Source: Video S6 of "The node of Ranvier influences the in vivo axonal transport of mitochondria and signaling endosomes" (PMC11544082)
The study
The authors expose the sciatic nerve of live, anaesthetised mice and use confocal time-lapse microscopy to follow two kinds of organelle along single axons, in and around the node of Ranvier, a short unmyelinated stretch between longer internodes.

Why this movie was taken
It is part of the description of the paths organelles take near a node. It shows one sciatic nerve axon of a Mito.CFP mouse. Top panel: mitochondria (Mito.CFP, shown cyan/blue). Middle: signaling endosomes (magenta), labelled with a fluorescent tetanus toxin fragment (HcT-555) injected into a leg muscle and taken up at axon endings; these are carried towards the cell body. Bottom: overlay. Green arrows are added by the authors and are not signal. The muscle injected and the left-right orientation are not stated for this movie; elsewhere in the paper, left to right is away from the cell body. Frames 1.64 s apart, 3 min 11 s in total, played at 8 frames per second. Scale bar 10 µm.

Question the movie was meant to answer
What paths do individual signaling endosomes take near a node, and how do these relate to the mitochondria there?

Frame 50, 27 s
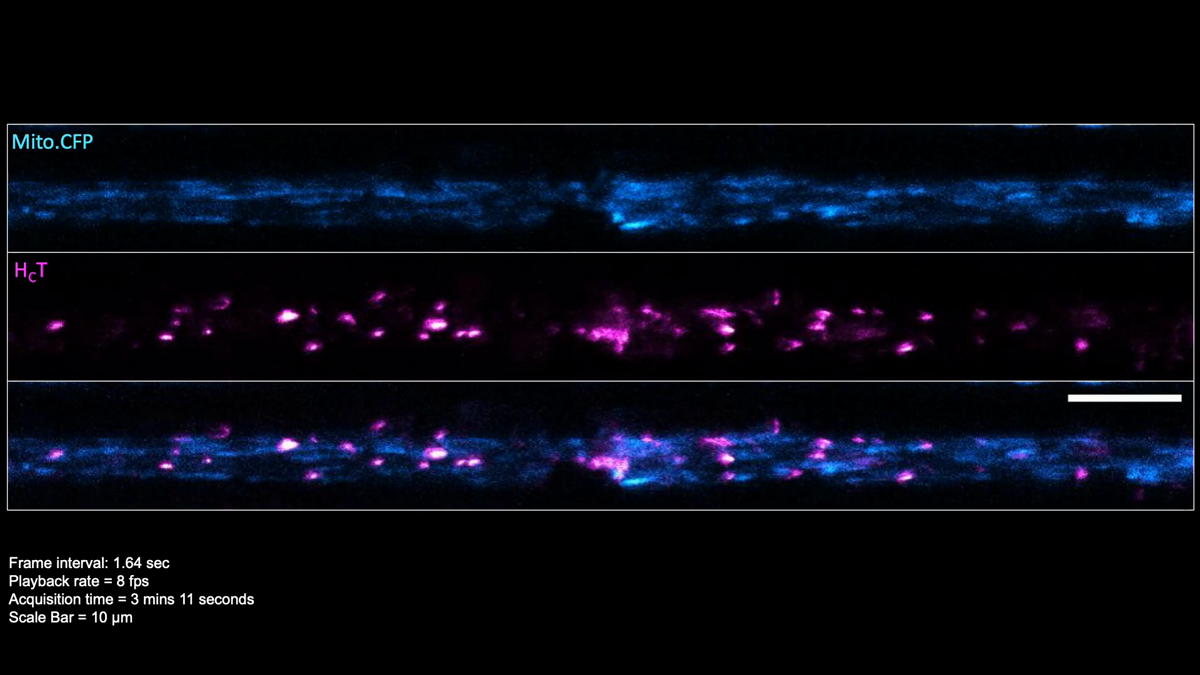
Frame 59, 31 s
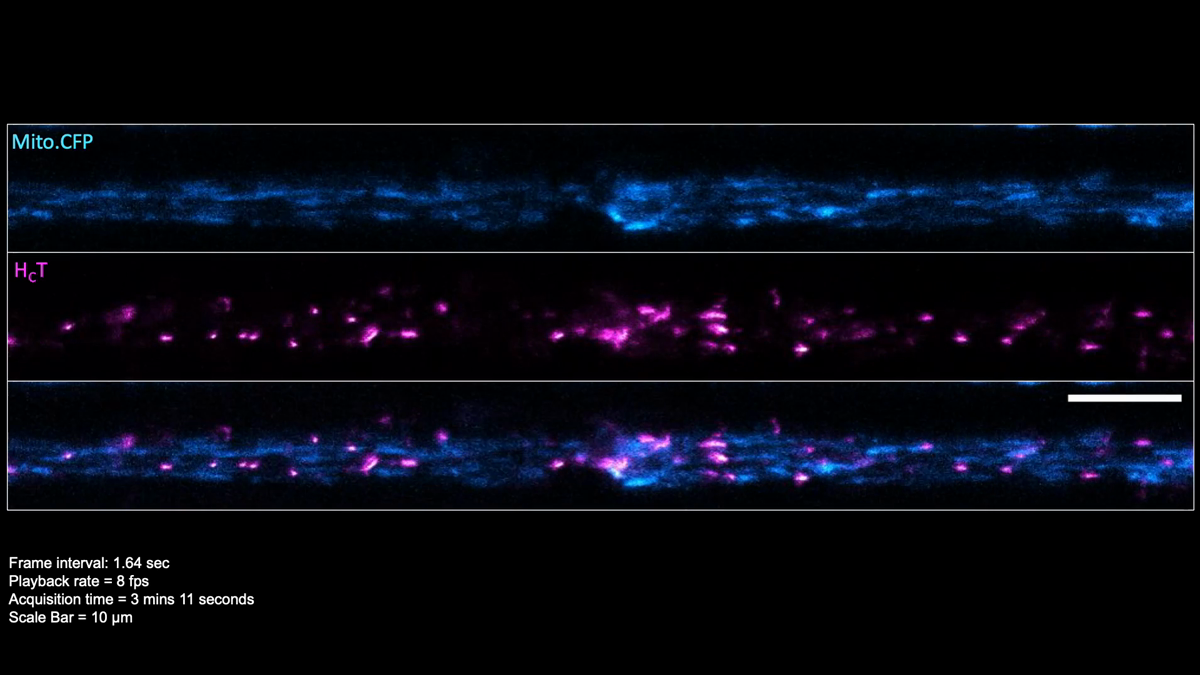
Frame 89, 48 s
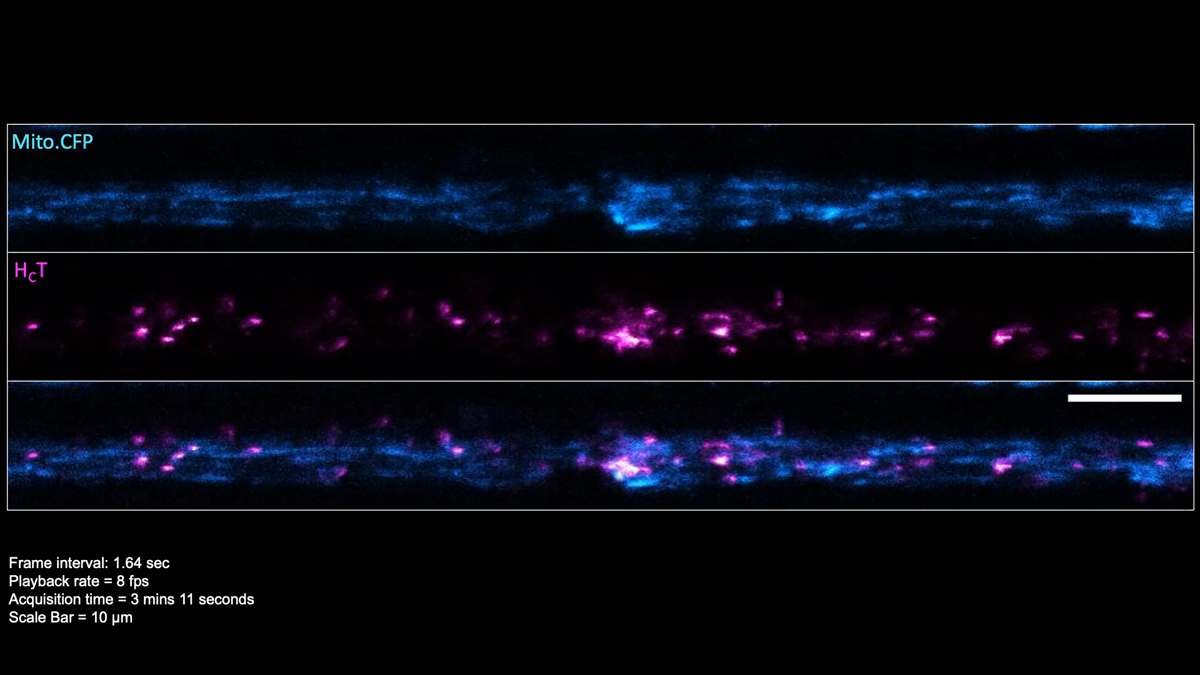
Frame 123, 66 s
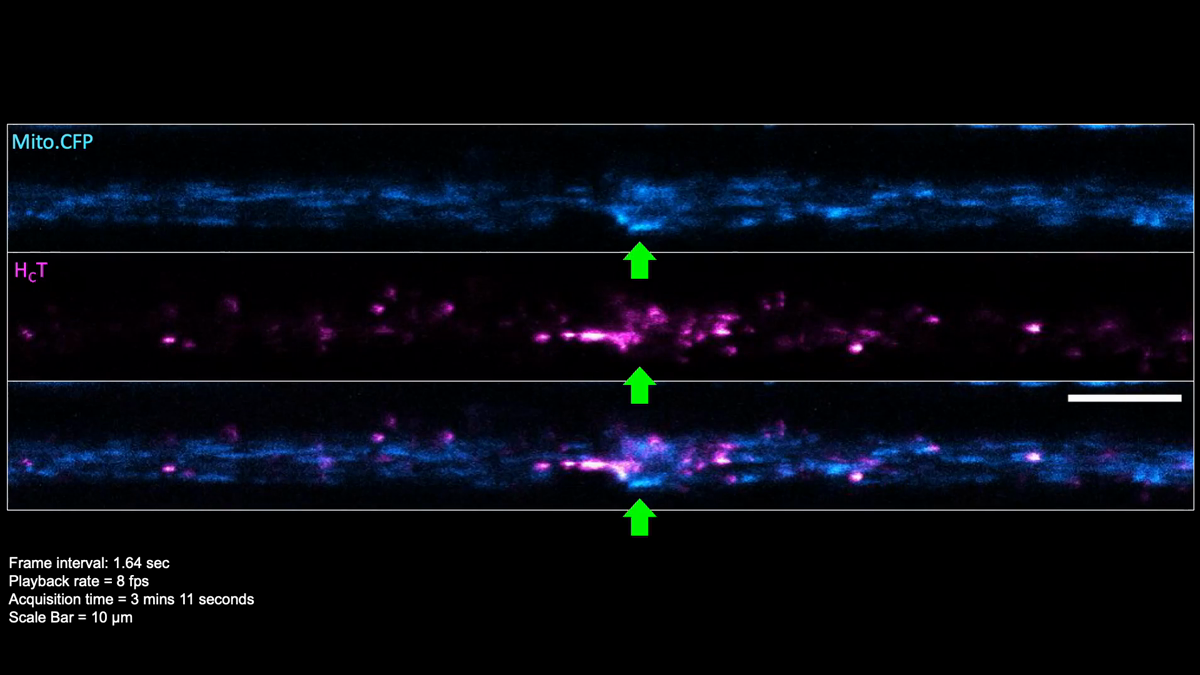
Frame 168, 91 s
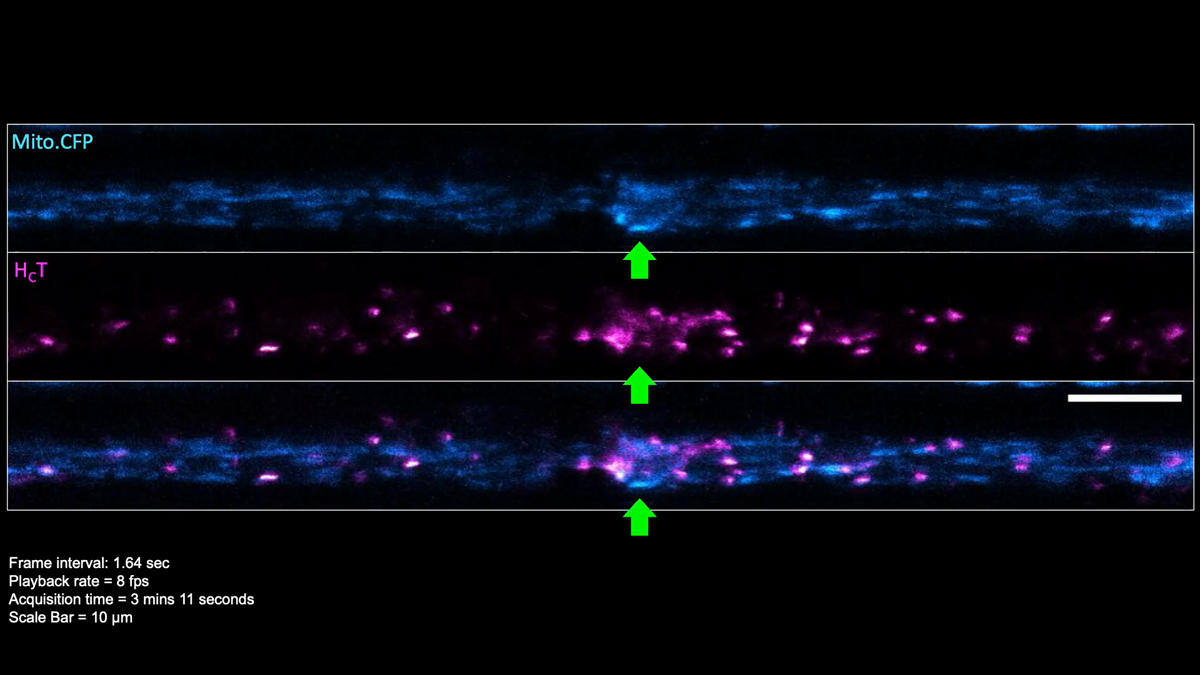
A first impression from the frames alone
Endosomes compact at the mouth, pass into the constriction as a line, then regroup at the exit. Seen: HcT signal gathers into one bright clump at the distal mouth (54 s), draws out into a line through the narrow part (60-71 s), separates from the mouth and re-clumps just beyond it (76-81 s), then leaves as two carriers (87 s). Shorter versions follow compaction around 138 and 147 s. The background predicts endosomes passing a narrow axon, but not collective clearance. Independent carriers with random dwell times would give scattered exits. Inference: cargo may wait for a shared scarce track, a local change (ATP, calcium, tubulin state) may switch many motors on together, or clustered endosomes may be mechanically coupled. One large batch in about 3 min could still be chance clustering of arrivals.

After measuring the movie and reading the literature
A node queue empties piecemeal, not clearly in batches
At one narrow node of one nerve fibre, a bright knot of cargo once stretched into a short line and paused beyond the node before leaving as two carriers, but other carriers left at other moments, the main pool never emptied, and counts of departures look no more bunched than chance predicts.

Signaling endosomes travelling to the cell body must pass the narrow node, and on its far (distal) side they form a standing pool. The first reader described one batch compacting there, stretching through the constriction, regrouping beyond it and leaving together. The tests that would decide why (tracking each carrier, many nodes, calcium imaging) could not be run here, so the cause remains untested.

The sequence of shapes was seen once, in one node. Between 46 and 90 s a bright knot builds at the distal mouth, a line of at least three spots forms through the neck at 64-72 s, and a bright body then sits almost still about 5-6 µm proximal of the mouth until about 82 s, when it lengthens and leaves as two carriers. It is three to four times as bright as a median moving carrier, so it may hold more than one endosome (inference). Drift, saturation and repeated frames do not produce it. The two "shorter versions" were not confirmed.

Collective clearance does not hold. The mouth pool persists throughout. One carrier seems to join the line from further distal, and spots appear ahead of it at about 67, 70, 77 and 82 s, which suggests piecemeal exit, although identities were not tracked.

If this node released cargo in groups, carriers past it should be more bunched than those approaching. The variance-to-mean ratio of counts is 0.79 past the node and 0.81 before it, inside the range simulated for independent carriers (0.6-1.5); simulated pairs and triples give medians of 1.7 and 2.5. Some measurements lean the other way. Bright carriers are most dispersed just past the node in both movies tested (1.09 and 1.17), still within chance but overlapping the range for pairs; counts past the node also stay correlated for longer, and signal flow there is burstier. Rare tandem departures therefore remain possible.

None of three usable other movies repeats the full sequence. Video S2 has a looser event: an object parked for about 80 s, then several carriers leaving close together.

The source paper reports the distal pool, funneling, slowing and pausing. Its Figure 4B shows the parked body and departing pair while marking only a circling endosome. Jams and cargo moving in pairs are known in cultured cells (PMC10645962).

Best reading, about 70%: carriers pause independently in a crowded narrow segment and sometimes overlap into a short queue. Coupled pairs remain possible; a shared on-switch is unlikely.

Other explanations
1. Coupled or tandem endosomes leaving together, about 20%. For: blob 3-4 times the median carrier brightness, dividing into two; two other pairs by eye (23-26 s, 166-167 s); bright-carrier dispersion and persistence past the node slightly higher than before it. Against: no excess of pairs within 25 or 40 px; all-carrier Fano 0.79. Coupling itself is untested.
2. A local switch (calcium, ATP, tubulin state) turning many motors on together, about 4%. Against: spots lie ahead while the blob is parked, the mouth pool does not empty, and exit counts are not over-dispersed. No calcium or ATP readout exists, so this is untested directly.
3. Strict single-file blocking on one scarce track, about 4%. For: the line lies on one level. Against: spots appear beyond the parked blob at 77 s, though whether they passed it was not tracked.
4. Drift, focus, saturation or repeated frames, about 2%. Lateral drift is smooth, saturation negligible and repeats identified. Slow focus change may explain the dip in total node signal at about 20-60 s and cannot be measured in a single plane.

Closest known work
PMC11544082 (source, opened): same movie, and the later part of the event is visible in Fig. 4B; distal accumulation, funneling, slowing and pausing reported; grouped exit not analysed. 
PMC10645962 (opened by passages), the nearest other paper: label-free imaging in cultured cells (COS-7 among them) shows jams, pairs and trimers moving together, one pair splitting, and collective migration. Same: jamming, then grouped movement. Differs: not axons, not nodes, not in vivo. 
What is left as new: one described queue at a node in a living mouse, and a test of exit bunching at that node that found no routine batches. 
PMC9008462 (opened for keywords, no match): retrograde BDNF transport; no relevant passage found. 
PMC6823667 (not opened, abstract): review of crowding limiting axonal cargo. 
PMC7873188 (not opened, abstract): vesicles pause at microtubule ends. 
PMC13131845 (not opened, abstract): model of mitochondrial jams in axons.

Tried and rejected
Collective emptying of the mouth: rejected, because mouth intensity stays high. Excess of pairs within 25 or 40 px past the node: not found; at 60 px 1.03 of null, p = 0.056. Over-dispersed exit counts: not found, with simulated batches as a positive control. Bright carriers only: within chance, but highest just past the node in both movies. Drift, saturation and splices: checked; one repeated frame (56 s) and a looped last frame found, neither creating the event. Limits: the simulation assumes 4-5 frames of visibility and no merging of close spots, so it speaks against routine batches, not rare ones or a minority of pairs. A check kept the repeated frame; checks dropped it from the S6 analysis (the count indices in a check keep an empty slot there). The first frame view was cropped too high and was replaced by a check. The first attempt on S2 ran out of memory and was redone.

